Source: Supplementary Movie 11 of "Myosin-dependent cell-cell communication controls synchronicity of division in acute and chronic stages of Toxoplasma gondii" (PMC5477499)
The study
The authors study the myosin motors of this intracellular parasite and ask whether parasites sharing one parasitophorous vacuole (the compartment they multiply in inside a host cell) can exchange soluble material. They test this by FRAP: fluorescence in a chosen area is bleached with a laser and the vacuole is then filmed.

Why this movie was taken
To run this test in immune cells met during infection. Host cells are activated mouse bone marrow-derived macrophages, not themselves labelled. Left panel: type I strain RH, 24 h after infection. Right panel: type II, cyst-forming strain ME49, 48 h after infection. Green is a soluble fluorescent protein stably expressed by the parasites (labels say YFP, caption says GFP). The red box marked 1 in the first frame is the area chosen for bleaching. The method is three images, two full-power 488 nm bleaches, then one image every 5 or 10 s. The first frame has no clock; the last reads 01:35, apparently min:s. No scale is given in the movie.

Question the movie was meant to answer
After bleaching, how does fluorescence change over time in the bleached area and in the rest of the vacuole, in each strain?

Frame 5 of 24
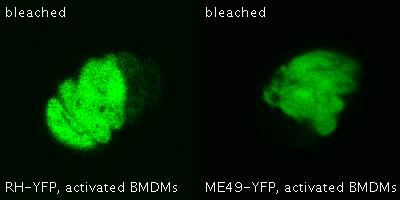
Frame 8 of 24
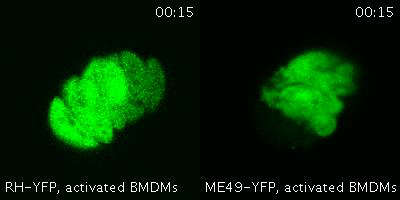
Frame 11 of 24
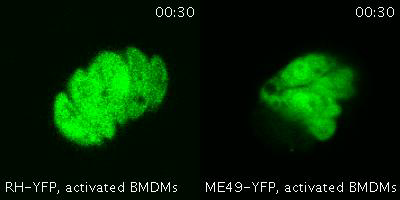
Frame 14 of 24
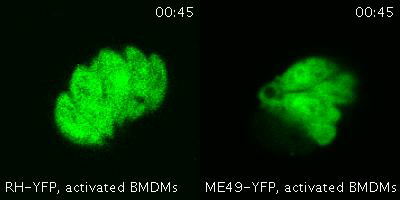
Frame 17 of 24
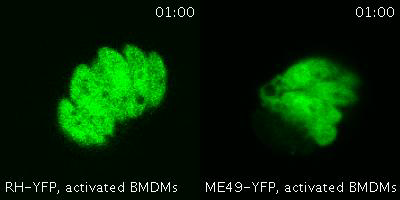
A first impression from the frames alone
A whole ME49 group stays isolated beside bright sisters. Frames: the bleached group stays nearly black for 95 s along a sharp, curved border, and the bright parasites next to it show no matching loss, whereas RH lobes refill in the same time. Knowledge: vacuole-mates are normally clonal and often linked through a residual body, so isolation of a group is not the default. Inference: the vacuole may be divided into communicating cliques by loss of one early link, by stage conversion or by macrophage stress. Two vacuoles lying side by side in one macrophage is the main mundane alternative.

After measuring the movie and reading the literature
One bleached parasite unit stays cut off
In the one ME49 Toxoplasma vacuole filmed in an activated macrophage, a bleached unit about the size of one parasite stays dark for 95 s while its neighbours stay bright, a loss of connection that the paper itself shows and counts.

What cannot be tested comes first. The movie holds one bleached unit in one ME49 vacuole, with no membrane or residual-body marker. It cannot prove one vacuole, nor show whether the other parasites form cliques, nor why a link was lost.

Toxoplasma parasites sharing a vacuole normally share cytoplasm, so a bleached one refills within about a minute. Here it does not. After correction for drift and rotation, the unit falls to 2-5% of its brightness, reaches 4-12% by about 30 s, and stays flat to 01:35. The unbleached sum does not fall (675,708 to 688,422), and no large neighbouring area empties. The same measurement finds exchange where it exists: RH rises 0.16 to 0.78 while its neighbours fall 0.96 to 0.79, and wild-type ME49 rises 0.10 to 0.53. In five other movies, 6 of 16 partly bleached panels show a low plateau, 5 partial recovery and 5 recovery above half.

Some results go against a clean reading. A strip within 10 px of the border dims to 0.71-0.84, with a loss similar in size to the unit's small gain; the border also moves and blurs, so a small transfer is not excluded. The unit's rise exceeds that of the myosin J mutant (0.05 to 0.04). A wholly bleached vacuole does not rise at all, so the source of the rise is unexplained.

'A whole group' is not supported. The unit is about 5.9 x 2.7 um by the Fig. 9c bar, the size of one parasite. Its brightness is one plateau with a dim shoulder and no gap, behind a dark line. Two parasites are possible. I infer, but have not shown, that the line is a cell border.

The isolation is the paper's own result. Fig. 9c is this vacuole, still dark at 02:00. Fig. 9d counts about 33% of 36 ME49 vacuoles connected in activated macrophages against about 76% of 26 in non-activated ones. The text says communication is lost and suggests stress. Cyst-wall marker was not higher in activated cells, so stage conversion is a weak cause. 'Activated' refers to M-CSF medium.

Partly linked vacuoles are also published: pairs in early cysts, uneven recovery after cytochalasin D and cut-off edge parasites in large RH vacuoles, and single-neighbour refilling after CAP loss.

Two adjacent vacuoles remain the main rival (about 12%). Overall the observation is real, its size overstated, and its content already reported.

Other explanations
1. Two vacuoles side by side: about 12%. For: no membrane marker; the dip at the border; the paper saw no recovery between two vacuoles in one cell. Against: one compact oval, units tightly apposed; MOI 1. The test (membrane marker) cannot be run.
2. Weak link or slow full recovery: about 3%. For: early rise, dim border strip. Against: flat from about 30 s; still dark at 02:00 in Fig. 9c.
3. Photodamaged parasite or link closed by the laser: about 2%. For: full-power bleach. Against: the same protocol leaves RH, KU80 and ME49 WT refilling.
4. Drift, focus or saturation: about 1%. Registration and saturation checks do not remove the isolation, though non-rigid change remains at the border.
Separate question, how many parasites the unit holds: two or more about 30%. For: dim shoulder at the right end, darkening beyond the box. Against: single-parasite size. Even a linked pair would repeat the published pairs of early cysts. The first reader's cliques need several groups bleached in turn; only one was.

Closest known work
PMC5477499 (source, opened): nearest; same vacuole, same conclusion, with counts. Left as new: nothing shown, only the untested question of which parasites in this vacuole remain linked.
PMC6785269 (opened, FRAP passages): after CAP loss a bleached parasite is refilled mainly by one neighbour, sometimes not at all, mapped with FRAP and EM. Same: partly linked vacuoles. Differs: mutant, not macrophages.
PMC6372287 (opened, FRAP passages): FRM3 loss disconnects parasites, with partial recovery in a few vacuoles. Differs: RH mutant.
PMC5375643 and PMC6147133: abstracts in search only, not opened.

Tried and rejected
Fixed ROIs: misleading (far zone falls 0.925 to 0.639, unit rises briefly to 0.174) because the vacuole moves about 10 px and turns about 8 degrees; replaced by registration.
'Neighbour fall proves exchange': not by itself. In one CytD panel neighbours fall 0.99 to 0.79 while the bleached unit only reaches 0.15 (not registered).
Lateral blur as the whole source of the plateau: halo 0.5 units at 14-20 px against 17 in the unit, so rejected in plane only.
Reversible GFP darkening as the source of the rise: my first suggestion, now without support because the whole-vacuole bleach does not rise.
First segmentation failed on Movies 1 and 2; rerun with each panel's own bleach frame worked.
Conservation test: too coarse to detect the unit's small gain.

